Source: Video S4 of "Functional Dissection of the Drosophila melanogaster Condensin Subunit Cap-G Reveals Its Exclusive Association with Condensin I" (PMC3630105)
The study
Condensin complexes help shape and separate chromosomes in mitosis. The authors express fluorescently tagged condensin subunits, and pieces of Cap-G, in living Drosophila melanogaster embryos, and also test which proteins bind each other.

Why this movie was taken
It belongs to a series asking which regions of Cap-G determine where the protein goes during the cell cycle. The embryo expresses Cap-G[C]-EGFP, the C-terminal part of Cap-G (amino acids 958-1351 of 1351, without the predicted HEAT repeats) fused to EGFP; in the matching figure, expression is driven by the maternal alpha4tub-GAL4-VP16 driver. Epidermal cells are filmed going through mitosis 14. There is one greyscale panel showing EGFP only, with no separate DNA marker; brighter means more fusion protein. Images are single confocal planes; the methods give 18 or 20 s between frames. The printed clock is min:sec and runs from 00:00 to 18:00. No scale bar is shown.

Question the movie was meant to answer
Where in the cell is this Cap-G fragment, and does its distribution change as cells pass through division?

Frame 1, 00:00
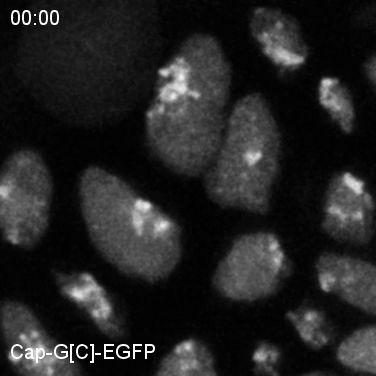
These are epidermal cells of a fly embryo, which wait in G2 of cycle 14 until a pulse of the phosphatase String (Cdc25) sends local groups into mitosis, so neighbours can differ in stage. Condensin I, made of the SMC2 and SMC4 ATPases plus Barren/Cap-H, Cap-D2 and Cap-G, normally loads onto chromosomes as they condense, then leaves as they decondense. The cells here make only the HEAT-less C-terminal third of Cap-G as the EGFP fusion, alongside, presumably, their own Cap-G. The test is whether this piece can enter nuclei and bind mitotic chromosomes by itself.

Most cells are in interphase and hold the fragment in their nuclei, leaving the cytoplasm nearly dark, so the C-terminal part is sufficient for nuclear accumulation. Within the nuclei the fragment is spread diffusely, with brighter irregular clumps, often near one edge. These could be chromatin-associated, perhaps heterochromatin, or aggregates of overexpressed protein; without a DNA marker I can't tell. The smaller, patchier profiles may be young daughter nuclei or simply nuclei cut near an end.

One large, rounded cell has only faint signal and no distinct nucleus. It is probably already in mitosis, its nuclear envelope permeable and the fragment diluted through the cytoplasm. The signal is about 1.4 times stronger in the middle of the cell than toward its margin, with no clear chromosome shape. That soft excess could be the spindle region, where soluble tubulin is known to concentrate in mitotic Drosophila cells (PMC11222656), or weak binding to chromosomes.

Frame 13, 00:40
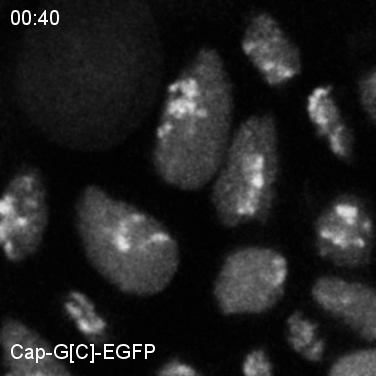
No cell visibly enters or leaves division in these 40 seconds. Interphase nuclei still retain the fragment, and the large rounded cell stays faint, with the same soft central excess and no clear chromosome shape in this plane, so if it is in mitosis the fragment is not strongly bound to its chromosomes here.

The nuclei drift together, probably as the epithelium moves, and the optical section seems to cut several at a new level. One central nucleus goes from a single bright spot to an elongated chain while its outline narrows. The nucleus beside the rounded cell keeps much the same clump arrangement, so its clumps are fairly stable structures, set in a diffuse, probably mobile pool.

One small nucleus loses its diffuse surround and now shows two bright strands. Profiles becoming patchier as they shrink suggests that the clumps sit toward one nuclear end. That would fit heterochromatin gathered at one pole, as known in cycle 14 nuclei (PMC8116211), and favours end-on cuts over young daughters, though aggregates remain possible.

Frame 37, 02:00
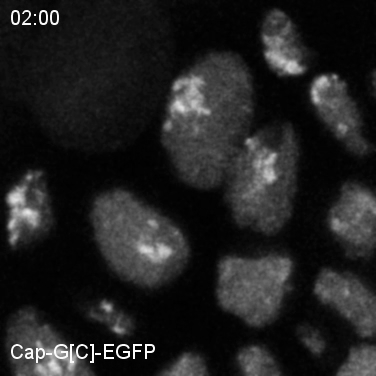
The interphase nuclei keep the fragment inside, with sharp borders against a dark cytoplasm, so their envelopes still act as a barrier and none has visibly broken down. The clumps persist for more than a minute in the nucleus beside the rounded cell, even as its profile broadens, which strengthens the case for slowly rearranging structures within a diffuse pool.

Elsewhere, one nucleus loses most of its clumps while its diffuse signal remains, and another shrinks to a mostly clumped profile. These opposite changes are best explained by nuclei shifting through the single optical plane, and again suggest that clumps occupy one part of each nucleus.

One clump-poor nucleus becomes angular with a concave edge, and a neighbour gains a dark notch. Crowding could deform them, or centrosomes could be indenting them in early prophase; no condensed chromosomes are resolved to decide. The rounded cell still shows no chromosome-shaped enrichment in this plane, and its stage remains uncertain.

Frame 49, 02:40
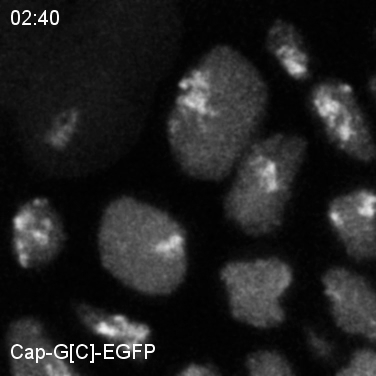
The rounded cell is leaving mitosis, and the fragment now marks one of its separated chromosome sets. Against the faint cytoplasm a thin streak appears at 02:20, roughly twice as bright as its surroundings and with a finer tail pointing toward the cell's middle, as trailing chromosome arms would. By 02:40 it is broader and brighter, with a dark centre. It lies toward one end of a cell that has visibly elongated, as expected in late anaphase; the sister set is outside this plane or field. This supports the earlier reading that the cell was mitotic with the fragment dispersed.

The elongated, tailed shape favours binding to condensed chromosomes over filling of a closed nucleus at first; import could add to it as the envelope re-forms, and chromosomes drifting into the section could exaggerate the suddenness. Enrichment this late is unlike intact condensin I, which loads early, though earlier chromosomes may simply have been missed.

The angular nucleus becomes more deeply indented but keeps a sharp border and its fragment, so it has not broken down. Prophase centrosomes remain a possibility. Other nuclei retain their clumps.

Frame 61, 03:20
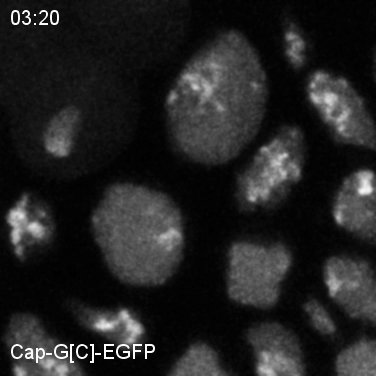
The rounded cell keeps building its daughter nucleus and has begun to cleave. Between 02:40 and 03:20 the chromosome set's dark centre fills and its profile grows by about half and brightens, with a defined edge against the faint cytoplasm. A resealing envelope importing the fragment would do this, filling the nucleoplasm around decondensing chromatin; a shifting section could contribute. The faintly labelled cell indents beside the nucleus at 03:00, and by 03:20 a dimmer band separates the lobe holding this nucleus from the lobe beyond, as a cleavage furrow would. The sister nucleus is not in this plane.

The nucleus touching the largest one changes from mostly diffuse with one clump to a granular network with a dimmer surround, mostly within 20 seconds. That speed favours a section through its clump-rich end over chromosome condensation, although early prophase isn't excluded.

The angular nucleus largely loses its side notch by 03:00 and then shows one along another edge. These reversible deformations, without fragment loss, weaken the case for prophase centrosomes indenting it.

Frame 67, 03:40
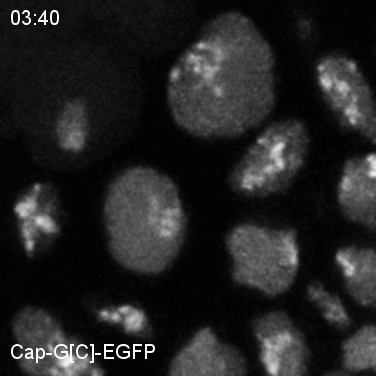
The daughter nucleus holds the fragment it has gathered but doesn't clearly grow or brighten in these 20 seconds. It remains a compact, filled profile, brighter at one end, against faint cytoplasm. Import may be slowing, or a shift in the section may hide further gain. The furrow is sharper: a distinct dark cleft now cuts in between this nucleus's rounded lobe and the faint lobe beyond, so cytokinesis is under way, though whether it is complete can't be seen in one plane.

The nucleus touching the largest one replaces its granular network with a thicker chain of clumps inside a diffuse pool. It keeps its border, and the fragment doesn't spread into separate condensing threads throughout the nucleus, which further weakens the prophase reading. A slightly different cut through joined clumps is the simplest explanation, though clump movement could contribute.

The angular nucleus now shows a bright patch along one edge, so its earlier clump-poor look probably reflected the plane of section. The largest nucleus keeps its clumps on one side as its outline becomes rounder, again consistent with a persistent compartment. No nucleus visibly enters mitosis.

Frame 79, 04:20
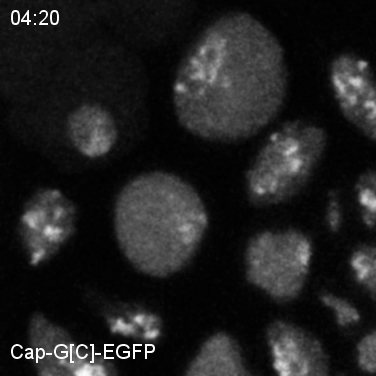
The daughter nucleus is expanding and rounding up, as expected when a new envelope imports protein and chromatin decondenses. Its profile grows from a narrow oval at 03:40 to nearly a disc by 04:20, about 40% larger in area, and stays at least as bright, so it probably holds more fragment; my suggestion that import was slowing now looks premature. A more equatorial cut could add to the apparent growth. The fragment is mostly diffuse, with mild enrichment toward one end rather than the discrete clumps of neighbours, so clumps may take longer to form. The surrounding cytoplasm remains faintly labelled, leaving some fragment still to import.

The large nucleus below the largest one becomes rounder as its clumps fade somewhat. Swelling before mitosis could do this, but its border and diffuse pool are intact, and a shifted section is equally plausible. In the nucleus touching the largest one, the chain resolves into separate clumps without losing the fragment, further evidence against prophase condensation. No nucleus visibly breaks down.

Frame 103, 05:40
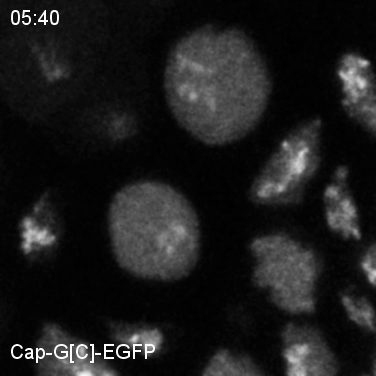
A second cell, next to the first daughter, leaves mitosis and the fragment appears on its chromosomes. Its cytoplasm is faint at 05:20, with only a soft central haze; by 05:40 a streak with forked ends stands out about twofold, much as the first cell's set did at 02:20. This is a separate cell rather than the first daughter's sister: it lies outside the cleaved pair, its cytoplasm is brighter than the strip between it and that pair, and its chromosomes are more than three minutes behind.

The daughter nucleus is now probably slipping out of the optical section rather than losing its fragment. It stays a filled disc at 04:40, then shrinks and fades to a blurred patch by 05:40, and the surrounding cytoplasm doesn't brighten as it would if the envelope had reopened. So part of the growth I credited to import at 04:20 may have been this same drift.

The largest nucleus changes from clustered clumps to fewer, dimmer ones with thin strands, and gains a shallow notch. Early prophase could produce both, but its fragment remains mostly diffuse behind an intact border, and a new cut could look alike.

The angular nucleus loses its bright patch while its indentations shift from side to side, suggesting a deformable envelope under changing forces. The small nucleus across from the central round one narrows to mostly clumps, again fitting a clump-rich end.

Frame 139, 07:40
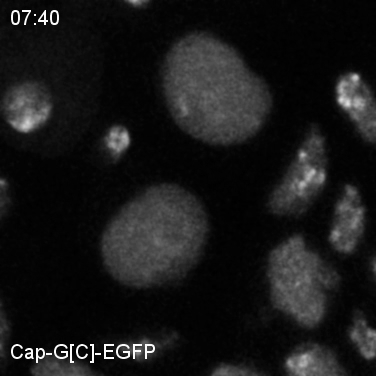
The second cell builds its daughter nucleus on the same schedule as the first. Its streak becomes an oval by 06:40 and a bright disc by 07:40, richer at one end, about two minutes from chromosome set to round nucleus, which again marks it as a neighbour dividing separately. Its sister is not in the plane, and some fragment remains in its cytoplasm. The blurred patch left by the first daughter sharpens into a small, clumped profile, so the fading was indeed drift, provided this is the same nucleus.

The largest nucleus and the large one below it lose nearly all their clumps, the first by 06:00 and the other by 06:20, but keep uniform, sharply bounded fragment. Neither swells: the largest one's profile shrinks by about a fifth from its extent at 04:20, and the lower one's hardly changes. The lower nucleus also dims by about 15% from 06:20 with almost no gain in its cytoplasm. Release from chromatin before mitosis is possible, as is a section missing the clump-rich end. Neither shows condensed chromosomes or breakdown, and the largest nucleus's changing notches again suggest reversible deformation.

The clumped nucleus at the left fades without its cytoplasm brightening, so it probably left the plane.

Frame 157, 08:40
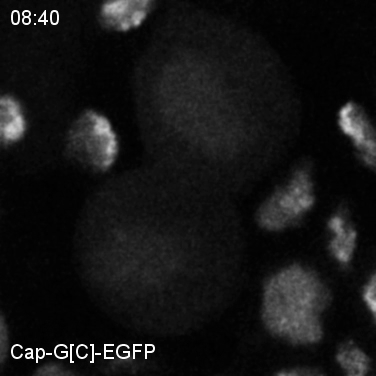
Two cells enter mitosis almost together, and their nuclei release the fragment. The largest nucleus and the one below it dim as their surrounding cytoplasm brightens, which drift out of the section cannot explain. The lower cell leads by about 20 seconds, its cytoplasm just beginning to rise at 07:40; both are clearly leaking at 08:00 and have lost over a third of their nuclear signal by 08:20. By 08:40 both cells are faint, rounded profiles with only a blurred excess where the nucleus was. Nuclear pores are probably disassembling, with remnant envelope perhaps slowing mixing, as in other fly mitoses.

No chromosome-shaped signal is left behind, so in this plane the fragment isn't detectably on condensed chromosomes at entry. This supports the rounded cell's mitotic reading. The clump loss at 07:40 now looks more like prophase release than a missed clump-rich end, and I dismissed centrosomal indentation of the largest nucleus too readily.

The second daughter's cytoplasm darkens while its nucleus stays bright, consistent with continued import. The presumed first daughter's profile broadens, its signal concentrated along one side.

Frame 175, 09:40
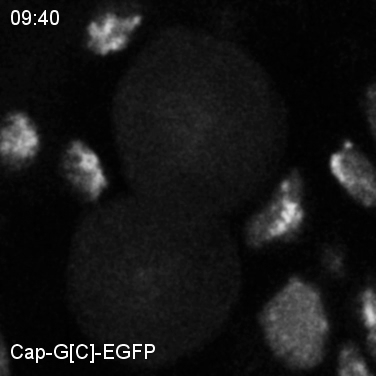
The two mitotic cells spread the fragment through their cytoplasm, but the mixing stops short of even. The nuclear excess of 08:40 fades, sooner in the lower cell, to a soft central zone that from 09:20 to 09:40 holds steady at about 1.4 times the outer cytoplasm. A gradient that stops falling is not simply slow diffusion out of remnant envelope. In other mitotic cells soluble tubulin and similar proteins stay concentrated in the spindle region (PMC11222656), and in fly embryos a spindle matrix holds some cell-cycle proteins there (PMC6261614); either could retain the fragment, as could weak binding to chromosomes.

Both cells are large and rounded, as mitotic cells are, and should be in prometaphase or metaphase, when intact condensin I is normally loaded. Small faint specks flicker inside them at 09:00 and 09:20; these could be residual clumps or weak local binding, but none persists as a chromosome-shaped structure in this plane.

The large clump-poor nucleus beside the lower cell stays uniform and sharply bounded, as the two did before entry, so it may be next, though its patch at 03:40 shows that a section can miss its clumps.

The wedge-shaped nucleus next to the mitotic cells changes from mostly diffuse to a bright chain, while the small nucleus to its side nearly vanishes within 20 seconds without any cytoplasmic brightening; both fit shifts of the section.

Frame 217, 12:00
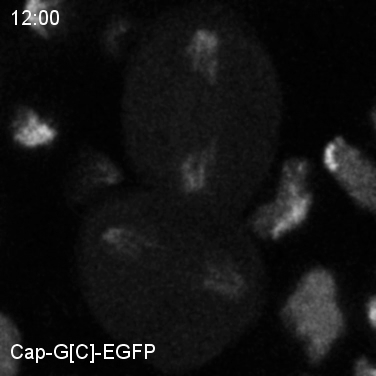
Both mitotic cells have entered anaphase, and the fragment builds up on their chromosomes as they separate. A weak sign comes first. From 10:00 to 11:00 a faint bar, about a quarter brighter than its flanks, persists across the centre of each cell. In the upper cell it lies nearly perpendicular to the axis on which the chromosomes then separate; in the lower cell it is oblique. These are probably metaphase plates with a little fragment on them. At 11:20 the bars give way to wider central hazes, by 11:40 each cell holds two separated, still faint sets, and by 12:00 the sets are much brighter, with arms apparently trailing toward the midzone. The upper cell has elongated and its sets are brighter although its nucleus leaked second, so it may be slightly ahead. No furrow is clear.

The arm-like shapes argue for binding to still-condensed chromatin rather than filling of a closed nucleus, while the remaining cytoplasmic signal shows that much of the fragment is unbound. Falling Cdk1 activity and dephosphorylation could permit the stronger binding. The timing is unlike that of the rest of Cap-G: in the companion film of mitosis 14, the complementary N-terminal and middle piece is already at least threefold over cytoplasm on metaphase chromosomes.

The clump-poor nucleus beside the lower cell changes shape but retains its fragment, so it hasn't entered mitosis.

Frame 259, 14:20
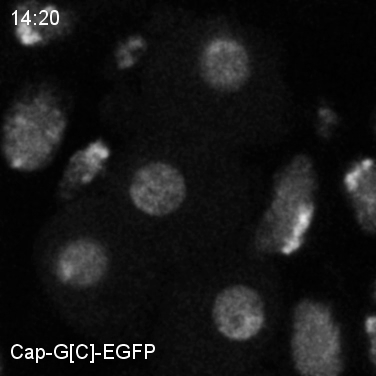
Both cells complete mitotic exit and turn their four chromosome sets into daughter nuclei filled with the fragment. The sets brighten to about three times the cytoplasm by 12:20. The trailing arms draw in by about 12:40 to 13:00, leaving compact bars as chromosomes finish segregating. The bars swell into ovals by 13:40 and smooth-edged discs by 14:20, while the cytoplasm darkens by about a third. This sequence fits chromatin binding first, then import through a re-forming envelope as chromatin decondenses. Bound and free fragment can't be separated here, but the daughters' mostly even signal suggests a large nucleoplasmic pool; only the lower cell's two nuclei show brighter patches near an edge.

The upper cell cleaves between its chromosome sets: a shallow waist at 12:20 becomes a deep furrow by 13:00, presumably driven by an actomyosin ring. The lower cell follows, indenting mainly from one side: a notch opposite its upper neighbour is visible at about 12:40 and has deepened by 13:40.

Four nuclei rounding in parallel make real expansion a better explanation for the first daughter's growth by 04:20. The clump-poor nucleus briefly shows an edge patch at 13:20 to 13:40, weakening my suggestion that it would divide next.

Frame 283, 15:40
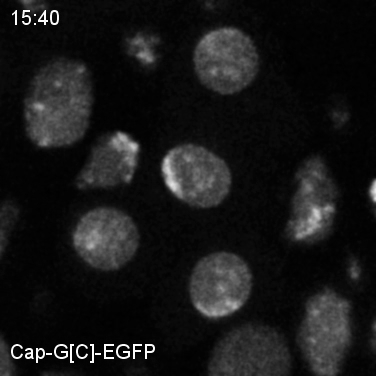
The four daughter nuclei keep importing the fragment and expanding, and now suggest how their chromatin is arranged. All four grow about a fifth wider, nearly half again in area, between 14:20 and 15:40 while becoming slightly brighter, and their cytoplasm darkens, so they gain total fragment rather than just spreading what they had.

A patch or crescent against the nuclear edge appears or strengthens in each, on the half facing away from its sister. It is clearest in the upper cell's lower daughter, where it sharpens from 14:40 onward but swings from about 40 degrees off the pole to the side of the nucleus, so the nucleus may be turning; in that nucleus's sister it is gone by 15:20, perhaps by leaving the plane. In fly embryos, centromeres lead in anaphase and leave pericentromeric heterochromatin on one side of the nucleus, the Rabl arrangement (PMC8116211). The shared starting orientation favours heterochromatin over random aggregates, although no DNA marker confirms it. It also shows that clumps can return within minutes of division, faster than I implied at 04:20.

The clump-poor nucleus keeps its fragment and has not entered mitosis. A different nucleus, large, uniform and dimmer than its neighbours, slides into view below the lower cell's daughters from 15:00.

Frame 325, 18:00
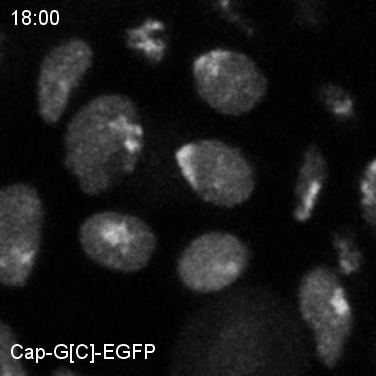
Another cell enters mitosis and releases the fragment from its nucleus. The large, uniform nucleus that slid into view below the lower cell's daughters at 15:00 keeps its border until 17:00, leaks by 17:20 and is a broad, faint haze by 18:00, again with no chromosome-shaped signal. Like the two before it, it showed no clumps before release. It is not the clump-poor nucleus I was following, which lies beside it, keeps its fragment and shows a bright edge patch again at 18:00; its clump-poor look reflected the plane of section and did not forecast division.

The four daughters stretch from discs toward ovals in almost dark cytoplasm and barely grow further, so most import is probably over. A patch returns in the upper cell's upper daughter by 16:40, on the side away from its sister, which supports the Rabl reading and its earlier loss from the plane. The patch in that nucleus's sister persists but now lies at its flank, about a quarter turn from the pole, as a rotating nucleus would show. The lower cell's left daughter gathers a denser cluster, as heterochromatin coalescing would.

The nucleus lying between the two cells' daughters and the second daughter of 07:40 broadens greatly, then shows a dark notch beside edge clumps at 18:00. It occupies the place of the presumed first daughter. If it is the same nucleus, it left mitosis only about 15 minutes ago, probably too soon for premitotic swelling; a section through a wider level is simpler. Breakdown isn't evident.

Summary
Interphase epidermal cells import Cap-G[C]-EGFP into their nuclei, where a diffuse pool surrounds brighter clumps, probably in chromatin-rich regions. One cell, apparently mitotic from 00:00, shows the fragment on a chromosome set at 02:20, cleaves by 03:40 and forms a fragment-filled daughter nucleus; a second, separate cell repeats this from 05:40 to 07:40. Two neighbours show the sequence best. Their nuclei lose most clumps by 06:00 to 06:20, then release the fragment between 07:40 and 08:20, presumably as nuclear pores come apart. The fragment spreads through the cell but stays about 1.4 times enriched in a soft central zone, probably the spindle region. From 10:00 to 11:00 a faint bar, probably the metaphase plate, persists in each cell. The chromosome sets separate by 11:40 and brighten to about three times the cytoplasm by 12:20. Both cells furrow, and all four sets swell into smooth-edged daughter nuclei by 14:20. Growth of nearly half in area as the cytoplasm darkens to 15:40 indicates import, and edge patches or clusters form by 18:00. A third nucleus, which slid into view at 15:00, leaks by 17:20 and is dispersed at 18:00.

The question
The fragment's distribution changes with the cell cycle: nuclear in interphase (00:00, 03:20), mostly dispersed through the cell after entry (08:40 to 11:20), on chromosomes in anaphase (11:40 to 12:20), and nuclear again after division (14:20 to 18:00). The C-terminal region can therefore enter nuclei and associate with anaphase chromosomes without the HEAT repeats, but shows at most faint enrichment at the presumed metaphase plate. The companion films make the contrast clear: full-length Cap-G (mitosis 12) and the N-terminal and middle piece (mitosis 14) are strongly on chromosomes from early mitosis and leave around telophase, and the latter piece is kept out of interphase nuclei. So strong early loading depends on the part missing here, while nuclear entry depends on the part present. Without a DNA marker, and in single planes, the faint bars cannot be proved to be chromosomes. Nor can the movie show whether binding is direct, whether it involves other condensin subunits, or whether endogenous Cap-G, presumably present, competes.

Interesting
1. The fragment builds up on chromosomes in anaphase, just before intact condensin leaves them. Falling Cdk1 activity might permit chromatin binding. I am fairly sure of the timing, detailed in two cells and matched by two more seen only as late sets, but unsure of the cause. Film it with His2Av-mRFP, and test phosphosite mutants and non-degradable Cyclin B.

2. Two nuclei lose nearly all clumps by 06:20, well over a minute before leaking, and a third is clump-free before it leaks. Prophase signals might release the fragment from chromatin before envelope breakdown. Confidence is moderate, because the section also shifts and one clump-poor nucleus never divided. Z-stacks with a DNA marker and an import reporter would order the events, and FRAP could show whether binding weakens.

3. Patches in new daughter nuclei start on the half away from the sister, most clearly at 14:40 to 15:00; in one daughter the patch then swings to the flank. They could be pericentromeric heterochromatin in the Rabl arrangement in a turning nucleus, with overexpression aggregates the alternative. I am moderately confident in the starting orientation, less in the identity. Co-image HP1 and the centromere protein CID, and repeat at lower expression.

